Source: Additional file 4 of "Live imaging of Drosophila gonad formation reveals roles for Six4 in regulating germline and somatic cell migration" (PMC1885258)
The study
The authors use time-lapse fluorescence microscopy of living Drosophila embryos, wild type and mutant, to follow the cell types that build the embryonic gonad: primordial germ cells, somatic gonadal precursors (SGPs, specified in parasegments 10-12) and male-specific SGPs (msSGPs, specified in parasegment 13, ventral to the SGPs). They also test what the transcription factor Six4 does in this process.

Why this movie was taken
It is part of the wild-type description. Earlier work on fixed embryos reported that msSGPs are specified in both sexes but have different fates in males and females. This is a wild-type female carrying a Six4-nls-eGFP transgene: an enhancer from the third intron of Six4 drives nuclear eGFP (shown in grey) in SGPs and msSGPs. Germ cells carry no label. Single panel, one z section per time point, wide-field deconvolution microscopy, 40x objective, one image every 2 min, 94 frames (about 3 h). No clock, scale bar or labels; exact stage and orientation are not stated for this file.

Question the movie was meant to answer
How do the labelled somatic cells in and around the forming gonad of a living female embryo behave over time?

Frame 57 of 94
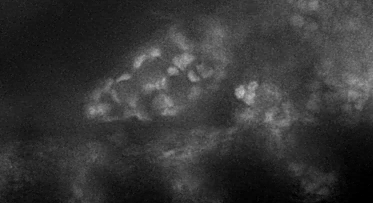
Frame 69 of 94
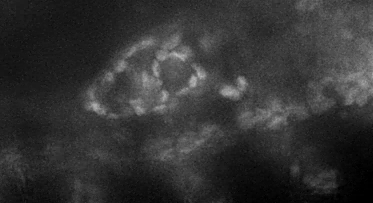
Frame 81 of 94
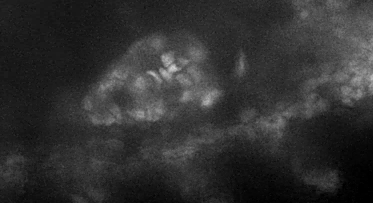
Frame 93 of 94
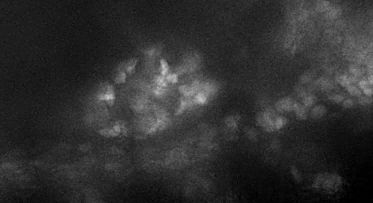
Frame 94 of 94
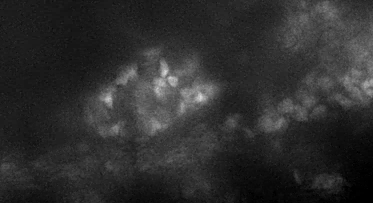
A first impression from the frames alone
In a female, an outside GFP-positive cell crosses the gap and joins the gonad edge as an intact nucleus. Seen: one of two smooth bodies outside the gonad becomes an elongated nucleus pointing at the gonad (frames 72-78). It touches the edge by about frames 80-81 and is a bright, rounded nucleus there at frame 83. The background says msSGPs have different fates in the two sexes, and fixed-embryo work has only male msSGPs joining. If this is an msSGP, the female guidance cue and motility persist up to contact, so the sex difference may act late or incompletely, with some cells escaping death. Alternatives are a late SGP, a wrongly sexed embryo, or contact followed by death after the movie ends. Identity is inferred from position only.

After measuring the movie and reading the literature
Outside cell joins the female fly gonad
In one living female fly embryo, one of two bright cells lying behind the forming gonad reaches it and stays to the end of the movie while the other leaves, as the authors themselves reported.

Two tests that the identity claim needs cannot be run here: msSGP or death markers in the same embryo, and depth, because the movie is one optical section. The count is one arriving cell in one wild-type female. In the only other female, an Hmgcr mutant, no arriving pair was seen, though its crowded projection makes that weak.

Within those limits the event is real. A bright clump behind the gonad, visible from about frame 30, resolves into two or so bodies by frames 57-66. The lower one stretches towards the gonad and its centre moves from x=235 at frame 66 to x=207 at frame 83. Gonad drift does not explain this: over frames 66-84 the gonad region shifts under 2 px in x and about 4 px in y, and its nearest edge stays near 203-209 px up to frame 78 while the body's front advances from 226 to 205 px. The dark gap falls from a relative depth of 0.81 to about 0.2 by frame 79. The nucleus then rounds up. From frame 84 it merges with gonad cells, so "intact single nucleus" is secure only for frames 79-83, although bright signal persists there to frame 94.

The first reader left out the companion's fate. It lets go at frames 75-76, moves about 32 px in 16 minutes and is blurred or gone by about frames 86-89.

Both fates are in the source paper. Figure 2C marks the cell that stays in cyan and the one that leaves in green. The text says a few fluorescent cells migrate from parasegment 13 in females and may be an msSGP subset or a distinct cell type. The authors prefer the second, because cells also detach in males. In the single male movie I do see bodies come off after the cluster joins, but the first splits into two faint spots and is lost, unlike the compact female leaver. That weakens, without refuting, the idea that they are the same kind of cell.

The observation is therefore confirmed and the interpretation only partly supported: movement up to contact is seen; msSGP identity, guidance and escape from death are untested. Caspase-positive Eya cells behind a fixed female gonad (Figure 5C) show that some cells die in this place. A mis-sexed embryo is unlikely given the far larger male cluster, but the Methods do not say how sex was scored. All five figures were opened and searches found nothing closer. What stays open, the identity and later fate of the cell that joins, was already posed in 2007; only the timing and gap measurements are added here.

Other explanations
(1) True msSGP escaping or delaying death, 38%. For: position, and Eya plus caspase cells behind a fixed female gonad, called likely msSGPs by the authors (Fig. 5C). The later Six4-mutant section also says ps13 cells with high GFP can be identified as msSGPs. Against: authors infer most female msSGPs lack reporter. The decisive test (Sox100B, Abd-B, caspase in the same embryo) cannot be run. (2) Late posterior SGP, 6%. Against: clump separate and brighter from about frame 30. (3) Mis-sexed male, 3%. Against: the one male has a much larger bright cap. Methods, read in full, do not say how embryos were sexed, so it stays open. (4) Overlap at another depth, or a dying fragment, 3%. Against: progressive gap closing and no fading at the tracked position (local mean 149 at frame 83, 178 at 94), though after 83 that signal includes neighbours. Death after the movie cannot be excluded.

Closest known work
PMC1885258 (opened): same movie, same cell, same event, same identity question; nothing is left as new except contact time and gap measurements. PMC2148063 (keyword passages only): male DSX-M in gonad soma; returned passages show no female cell joining; cites DeFalco 2003 on sex-specific apoptosis. PMC3530444 (keyword passages only): live SGP compaction; no msSGP passage returned. PMC12264712 (keywords): six4-nlsRFP marker; no match for msSGP or female. DeFalco 2003 (Dev Cell), the fixed-embryo study, was not opened and is known only through the source paper.

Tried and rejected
Gonad drift closing the gap: rejected by phase correlation and edge positions. Saturation and repeated frames: rejected. Automatic track of the upper cell: failed, replaced by segmentation. Hmgcr female as a repeat: no arriving pair seen, weak negative. S6 as a mutant control: not readable and sex unstated. Male detachments as proof of a shared cell type: weakened, since one such body breaks into two faint spots. Literature searches found nothing closer.

